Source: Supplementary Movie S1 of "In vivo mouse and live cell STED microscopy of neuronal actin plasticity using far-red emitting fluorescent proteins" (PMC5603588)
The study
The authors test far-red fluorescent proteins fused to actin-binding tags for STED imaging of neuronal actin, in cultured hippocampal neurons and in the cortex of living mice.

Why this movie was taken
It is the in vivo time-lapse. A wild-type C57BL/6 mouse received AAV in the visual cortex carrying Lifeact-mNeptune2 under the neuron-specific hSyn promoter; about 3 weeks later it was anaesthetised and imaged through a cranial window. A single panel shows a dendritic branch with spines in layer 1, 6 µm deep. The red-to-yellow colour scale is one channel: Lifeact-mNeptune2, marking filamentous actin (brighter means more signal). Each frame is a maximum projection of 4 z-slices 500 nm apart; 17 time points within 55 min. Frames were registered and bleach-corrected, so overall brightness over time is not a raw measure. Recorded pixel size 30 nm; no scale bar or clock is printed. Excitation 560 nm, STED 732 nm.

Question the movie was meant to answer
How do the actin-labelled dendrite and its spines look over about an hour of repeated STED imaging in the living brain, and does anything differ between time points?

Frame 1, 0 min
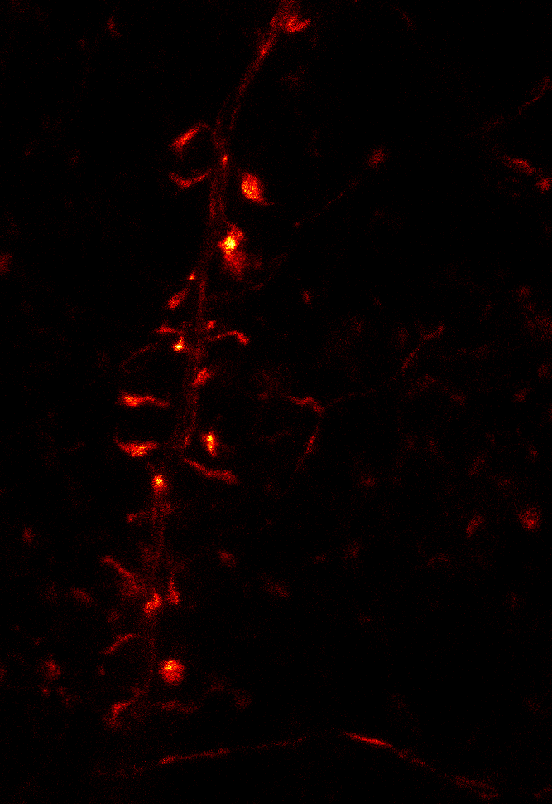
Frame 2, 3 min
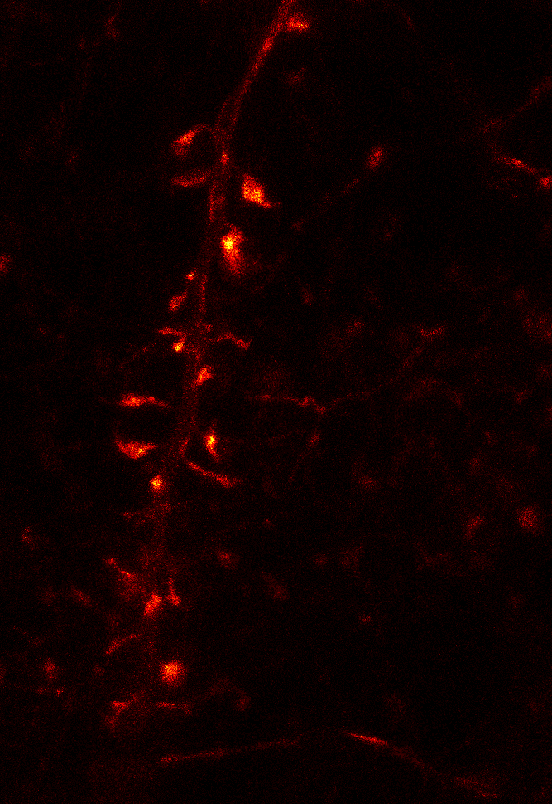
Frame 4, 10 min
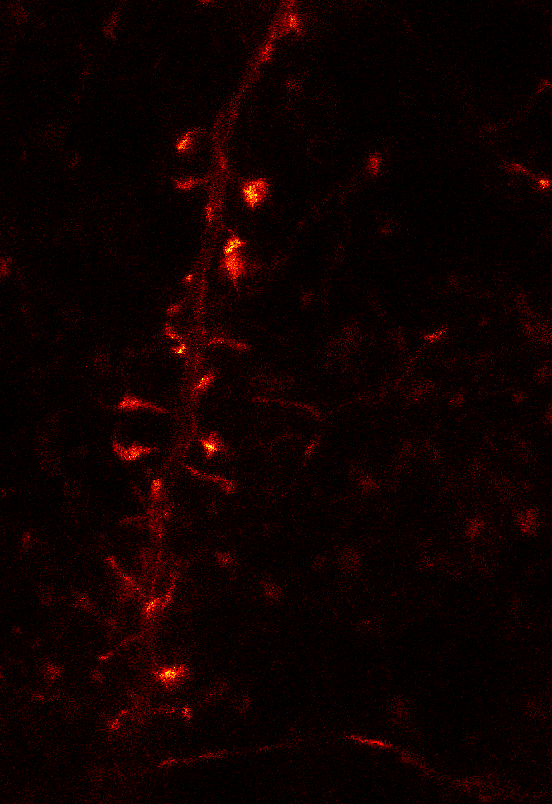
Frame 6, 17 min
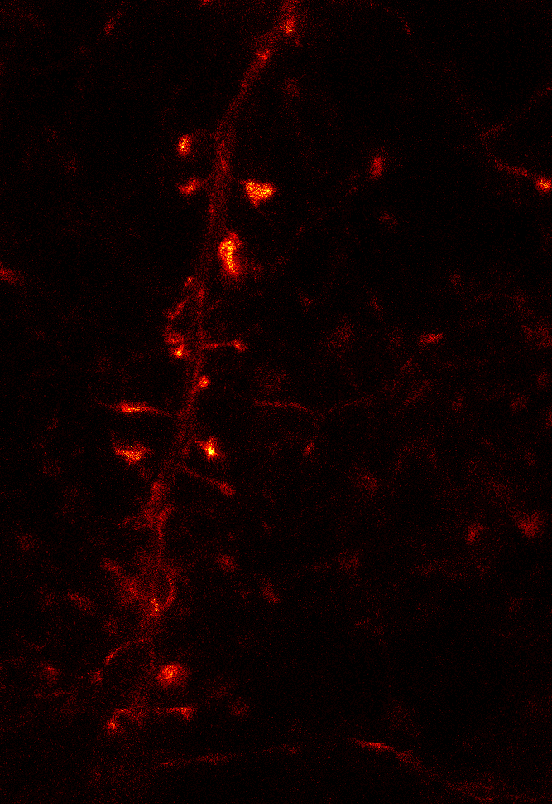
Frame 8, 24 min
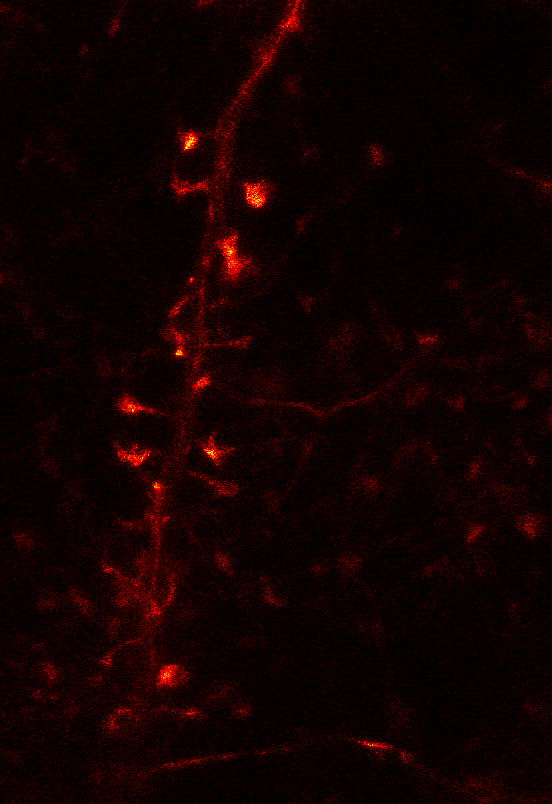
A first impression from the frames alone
A thin extension stays on one corner of a spine head for about 45 min. A fine extension rises from the same outer corner from 0 to 45 min, thickening to a hook at 10 min, becoming long at 21 min, blunt at 24 min and pointing outward at 28 min. Points on other heads mostly last one to three frames. A fixed base with a changing tip suggests a stable nucleation site or an anchored contact, such as a long-lived spinule. It is no longer seen at 48 min. A passing fine neurite touching the head remains possible.

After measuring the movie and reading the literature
A lasting whisker on one synaptic spine head
In a living mouse brain, a thin actin-labelled whisker was seen on the same corner of one dendritic spine head in all 14 snapshots over about 45 minutes while its length and direction kept changing, and in the last 3 snapshots it was no longer visible.

What cannot be tested comes first: there is no membrane or axon label, no raw z-slice and no second movie, so neither the owner of the process nor its cause is shown. This is one spine head in one mouse.

The process itself is there. A thin actin-labelled extension leaves the upper-outer corner of the cupped head in 14 of 14 frames from 0 to about 45 min and in 0 of the last 3. On a ring 0.72 µm from the head centre it stands 6-31 background SD high, against at most 4.6 elsewhere on the ring and at most 2.8 in frames 15-17. When the whole free side of the head is searched, this corner carries the longest process in 14 of 14 frames, and in 13 of 14 at a stricter threshold, where frame 10 fails.

Its base scatters by about 70 by 55 nm while its length ranges over 0.33-1.13 µm and its tip turns from steep to outward near 28 min. Lengths are soft: frame 5 lies within the control range, frame 8 barely above it, and the 1.13 µm of frame 7 halves at the stricter threshold.

The contrast with other heads is weaker than first written. On the one neighbour measured, comparable processes come in runs of one to three frames, but they too leave from the outer end, and by eye another spine keeps a point for six frames.

Focus does not explain it: the process survives the only focus jump, frames 12-13, and none accompanies its loss. A passing neurite is less likely but open. Eight of the 14 frames show nothing beyond the tip at 1.26-1.44 µm; the others show some signal, and farther out the upper head's own processes confuse the test.

I read it as a spine-head filopodium or long-lived spinule. Frames are 3.4 min apart, so a lasting structure and regrowth at one site look alike. 'Stable nucleation site' and 'anchored contact' are untested; a swinging tip argues against a fixed tip contact.

The paper prints this spine at all 17 time points in Fig. 2c without marking it; its text mentions only spine morphology changes, and the supplement does not analyse the movie.

The nearest known result is spine head protrusions of 1.3 µm lasting at least 40 min after chemical LTP in culture. Same-site spinules, in vivo filopodia in olfactory bulb, microglial contacts and photodamage are also known. New here is one superresolved cortical case with base and tip followed apart.

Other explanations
1. A labelled fine neurite touching the head (~14%). For: a dim fibre arches above the upper head in averages; in frame 7 the tip comes near the upper head's outer end; at 1.26-1.44 µm from the head centre frames 3, 4, 6, 7, 9 and 12 show 2-14 SD, and at 1.62 µm most frames show 2-9 SD against at most 2.2 in the mirror sector. That last ring is contaminated by the upper head's own processes, so it neither proves nor excludes a fibre. Against: in the other 8 of frames 1-14 nothing above 2 SD at 1.26-1.44 µm; nothing remains in frames 15-17 at the corner; direction changes between frames.
2. Serial independent protrusions at the same corner, or the pointed rim of a cupped head (~13%). For: short frames 5, 8, 10; sampling gap; outer-end preference on the upper head too. Against: 0.55-1.1 µm in frames 6, 7, 9, 11, 14 is more than a rim.
3. Imaging artefact, focus, motion smear or registration (~3%). Against: neighbouring heads do not copy it; survives the one focus jump. A small axial shift as the cause of its loss at 48 min is not fully excluded.
4. Light or label as contributor (not exclusive). Spine-head filopodia follow laser damage in vivo (PMC7470825), and high Lifeact expression removes spines (source paper). The process is present in frame 1, but a confocal image was also taken and its order is not known; there is no unlabelled or unexposed control.

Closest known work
Nearest: PMC3656002 (opened). Spine head protrusions in cultured hippocampal neurons, mean 1.30 µm, often with terminal swelling, lasting at least 40 min after chemical LTP. Same form and duration. Differs: culture, stimulation, RFP label, no base-versus-tip tracking in the passages read.
PMC9895827 (review, opened; describes Zaccard 2020, itself not opened): spinules recurring at one topographical site; long-lived ones 0.5-1 µm, some beyond 10 min. Same fixed-site idea; culture and acute slice, shorter imaging.
PMC5013674 (opened): spine head filopodia in vivo in olfactory bulb granule cells, mean 2.1 µm, ~45% of spines in 60 min. Living mouse; other cell type and two-photon resolution.
PMC5964317 (opened): 0.4-3.1 µm at microglial contacts in slice culture; lifetimes 12 or 27 min.
PMC7470825 (opened): adult cortex in vivo after photodamage; 'not observed during the baseline period'.
PMC8903838 and PMC3022016 (passages opened): STED and PALM of spines; no lasting corner process in what was returned.
Left as new: one superresolved case in adult visual cortex without deliberate stimulation, with base and tip followed separately.

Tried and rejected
A first unrestricted segmentation merged the head with the dendrite and was dropped. The sector-restricted measure could have forced the fixed angle, so I reran it over the whole free side: the corner still wins in 14 of 14 frames at 9% and 13 of 14 at 12%. The code does find cases and absences: the upper head's processes in frames 6 and 17, and nothing in frames 15-17. A refocus as the cause of loss at 48 min: the jump is at 12-13, not 14-15. A continuing fibre: averages and wider rings show no consistent one, but the outermost ring is contaminated and undecided. Processes on the right-hand and other heads could not be measured with this code, so no claim is made about heads in general.

